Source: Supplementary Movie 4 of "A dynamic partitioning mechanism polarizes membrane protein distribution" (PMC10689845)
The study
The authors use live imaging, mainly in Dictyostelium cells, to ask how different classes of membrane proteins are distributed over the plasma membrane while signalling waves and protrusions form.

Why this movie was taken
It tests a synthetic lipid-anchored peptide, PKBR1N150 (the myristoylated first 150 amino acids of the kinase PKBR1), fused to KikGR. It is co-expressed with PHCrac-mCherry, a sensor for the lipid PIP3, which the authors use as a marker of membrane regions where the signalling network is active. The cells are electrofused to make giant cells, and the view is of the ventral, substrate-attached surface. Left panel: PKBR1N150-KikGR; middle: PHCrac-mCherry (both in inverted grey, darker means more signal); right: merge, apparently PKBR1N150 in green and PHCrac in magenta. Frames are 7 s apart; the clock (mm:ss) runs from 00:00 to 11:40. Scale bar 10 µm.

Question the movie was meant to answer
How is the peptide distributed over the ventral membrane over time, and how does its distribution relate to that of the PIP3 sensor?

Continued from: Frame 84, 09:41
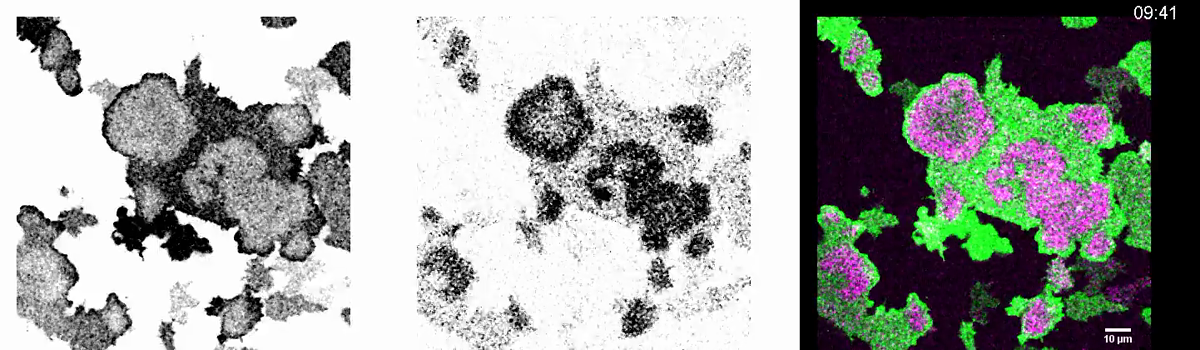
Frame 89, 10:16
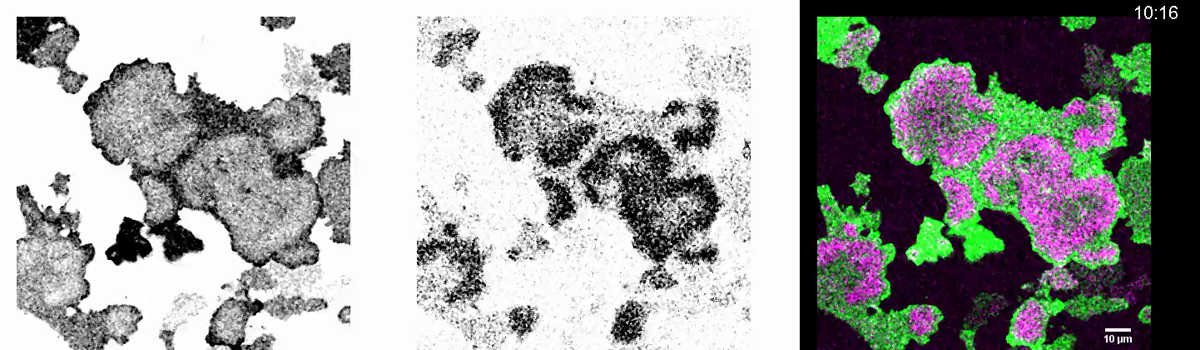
Expanding waves are consuming the remaining resting membrane. The upper-left ring widens by roughly another quarter and pushes out a lobed margin with a peptide-rich rim, while its core stays low in PHCrac. By 10:16 the ring is uneven: PHCrac weakens on its lower left, and its strongest front advances as blunt lobes toward the central zone. Resting membrane between them narrows to a peptide-rich corridor, without an obvious rise in peptide density, so displaced molecules probably spread, detach or both.

PKBR1N150 remains sparse in the upper-left core more than a minute after PHCrac began falling, again arguing against rapid rebinding. Where the ring opens toward the resting membrane by 10:16, the peptide border blurs, suggesting that lateral entry has begun.

The central arc joins its neighbouring patch by about 10:09. The peptide-rich island it enclosed becomes depleted even though PHCrac there is now modest, probably after activity swept through. The lower-right band and upper-right lobe also hollow, consistent with recovery trailing their fronts.

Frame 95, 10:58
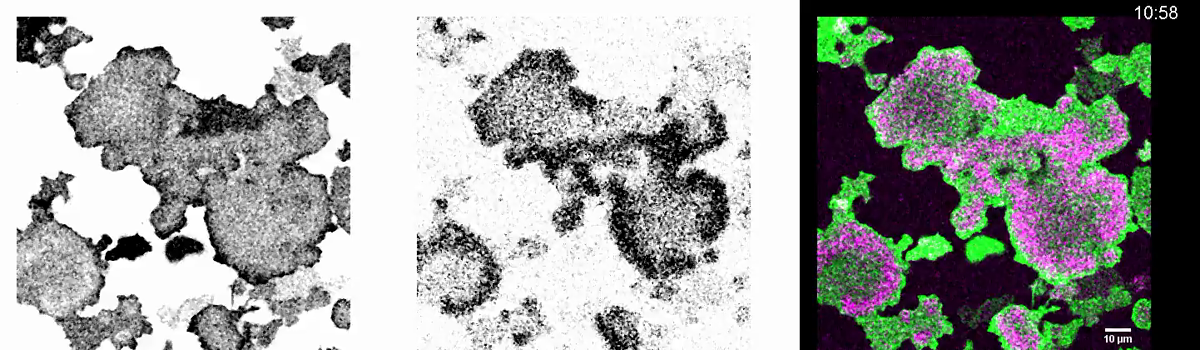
The two main active zones have collided and merged, removing the resting corridor between them. Their PHCrac fronts close on each other from about 10:30 and are joined by 10:51, while the central arc links to the upper-right lobe by 10:37 to 10:44. By 10:58 PHCrac forms one band across the junction, and neither wave visibly crosses into the other's core, as expected if refractory membrane lies behind each. PKBR1N150 disappears from the corridor as they meet; its main remaining dense patch lies along the upper concave edge, between the lobes.

The lower-right band has opened into a ring whose smooth margin advances several micrometres, and the upper-left margin also spreads. Both cores remain peptide-poor at low PHCrac, and a neighbouring cell forms a similar ring, so delayed refilling is not peculiar to one site. In the upper-left zone PKBR1N150 begins to return from about 10:37, but only along the flank nearest the remaining dense patch, which favours lateral entry. Between the zones, a gap in both markers opens from about 10:23, probably lifted membrane. Two peptide-dense, PHCrac-poor pieces lose about 40 to 50% of their contact area and draw out into smooth ellipses, as expected without protrusive activity.

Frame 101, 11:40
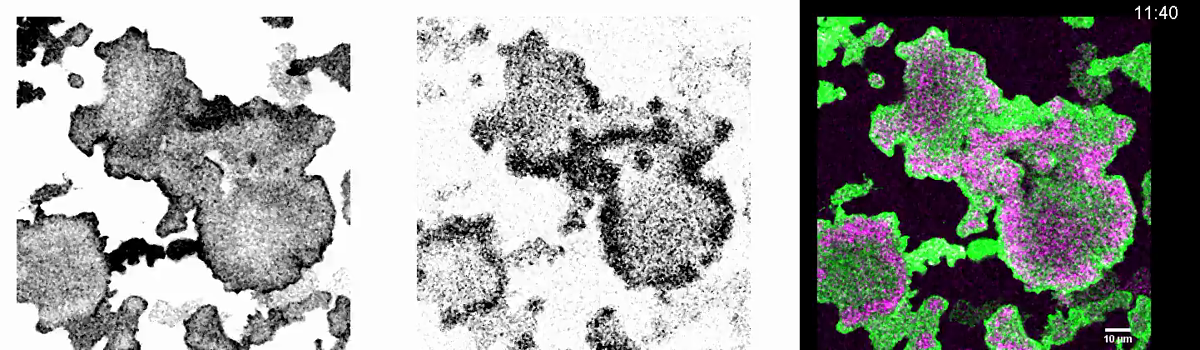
The older upper-left zone is recovering while the lower-right ring still spreads. In the upper-left lobe the PHCrac rim breaks up into diffuse signal and short edge patches, and the margin turns angular with pointed projections, as expected when wave-driven protrusion loses coherence. PKBR1N150 refills this lobe from its flanks, shrinking the depleted area to a pale core that keeps moderate PHCrac. Such inward refilling favours lateral entry, although rebinding spreading behind recovery could look similar.

The lower-right ring joins the central zone by about 11:12. Its core falls to resting PHCrac yet holds only about 60 to 70% of resting PKBR1N150. The collision band narrows to a thin arc below the peptide-dense upper edge, while the gap in both markers widens, probably through membrane lifting. The small notch lobe loses PHCrac and narrows.

The two peptide-dense pieces elongate and come into contact end to end by 11:40, one still carrying the faint PHCrac it had at 10:58. Across the movie, PKBR1N150 is reversibly depleted from PIP3-rich zones, but its delayed return prevents a perfect mirror image.

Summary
The giant cells' ventral membrane switches between an active state, rich in PHCrac (PIP3), and a resting state, rich in PKBR1N150. Switching is local, self-spreading and followed by recovery, as expected of an excitable network. At 00:00 one sharp-edged zone occupied the upper part of the central cell; by 01:03 it had travelled roughly 8 µm while membrane behind it recovered and regained peptide. A strongly labelled neighbour then pressed into the recovered side and probably fused with it by 02:34. New patches ignited in that neighbour and at its seam from about 01:45, expanded, hollowed into rings (03:16–03:37) and merged (04:26). The ring broke into arcs by 05:22. A spot ignited around 07:00 in the refilled centre, reached the cell edge by 08:24, hollowed by 09:34 and merged with neighbouring activity by 10:51 without visible crossing. At 11:40 one lobe was refilling while the lower-right ring still spread. Margins reached by waves usually spread as broad lobes, probably through actin assembly, whereas peptide-rich margins often tapered, fringed and retracted.

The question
Clearly for the pattern, largely for its timing and not for its mechanism. PKBR1N150 is not uniform: it is dense in resting membrane and reversibly depleted from PIP3-rich zones, to roughly half to two thirds of resting density, at travelling fronts, spontaneous patches and protruding lobes alike. The opposition is plainest at 00:00, 02:55 and 08:45, and appears in neighbouring cells. Loss is prompt, within a frame or two of PHCrac rising. Return is slower and often incomplete, so the two are not exact mirror images: at 10:16 and 11:40, ring cores low in PHCrac remain peptide-poor, and new lobes carry peptide-rich rims. Thus the membrane anchor plus 150 residues suffices for sorting here, without the rest of the kinase; full-length PKBR1 in the paper's own movie shows a comparable depletion. The movie cannot distinguish lateral redistribution from detachment and rebinding.

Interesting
1. Loss and return are asymmetric. Where PHCrac falls, PKBR1N150 typically regains part of its density within about 30 s, then stays below resting level; the large core at 10:16 had barely refilled after more than a minute, whereas the small enclosed core at 03:30 had regained nearly half. Recovering membrane may retain a property that excludes the peptide, or larger cores may take longer to reach by diffusion. The lag is fairly certain, its cause is not. KikGR is photoconvertible: converting resting-side peptide beside a ring would show lateral entry, while FRAP in enclosed cores of different sizes would test rebinding.

2. The first front carried a broad zone of denser peptide ahead of it, about 20–45% above membrane 12–18 µm away, which faded as the front stalled. Later patches and fronts lacked an obvious ridge. Displaced peptide may pile up only ahead of a fast, broad front, or detach; dim cytosolic signal would be missed. Confidence is moderate. Single-molecule tracking on both sides of a front, with cytosolic imaging, could separate these.

3. The neighbour's dense peptide spread as a gradient into the peptide-poor left lobe around 02:27 to 02:34, as expected if membranes fused and peptide diffused sideways through membrane recently rich in PIP3. Confidence is low, because one cell overlying the other could look similar. Photoconverting one partner before fusion would show directly how fast the peptide moves and whether it halts at an active border.

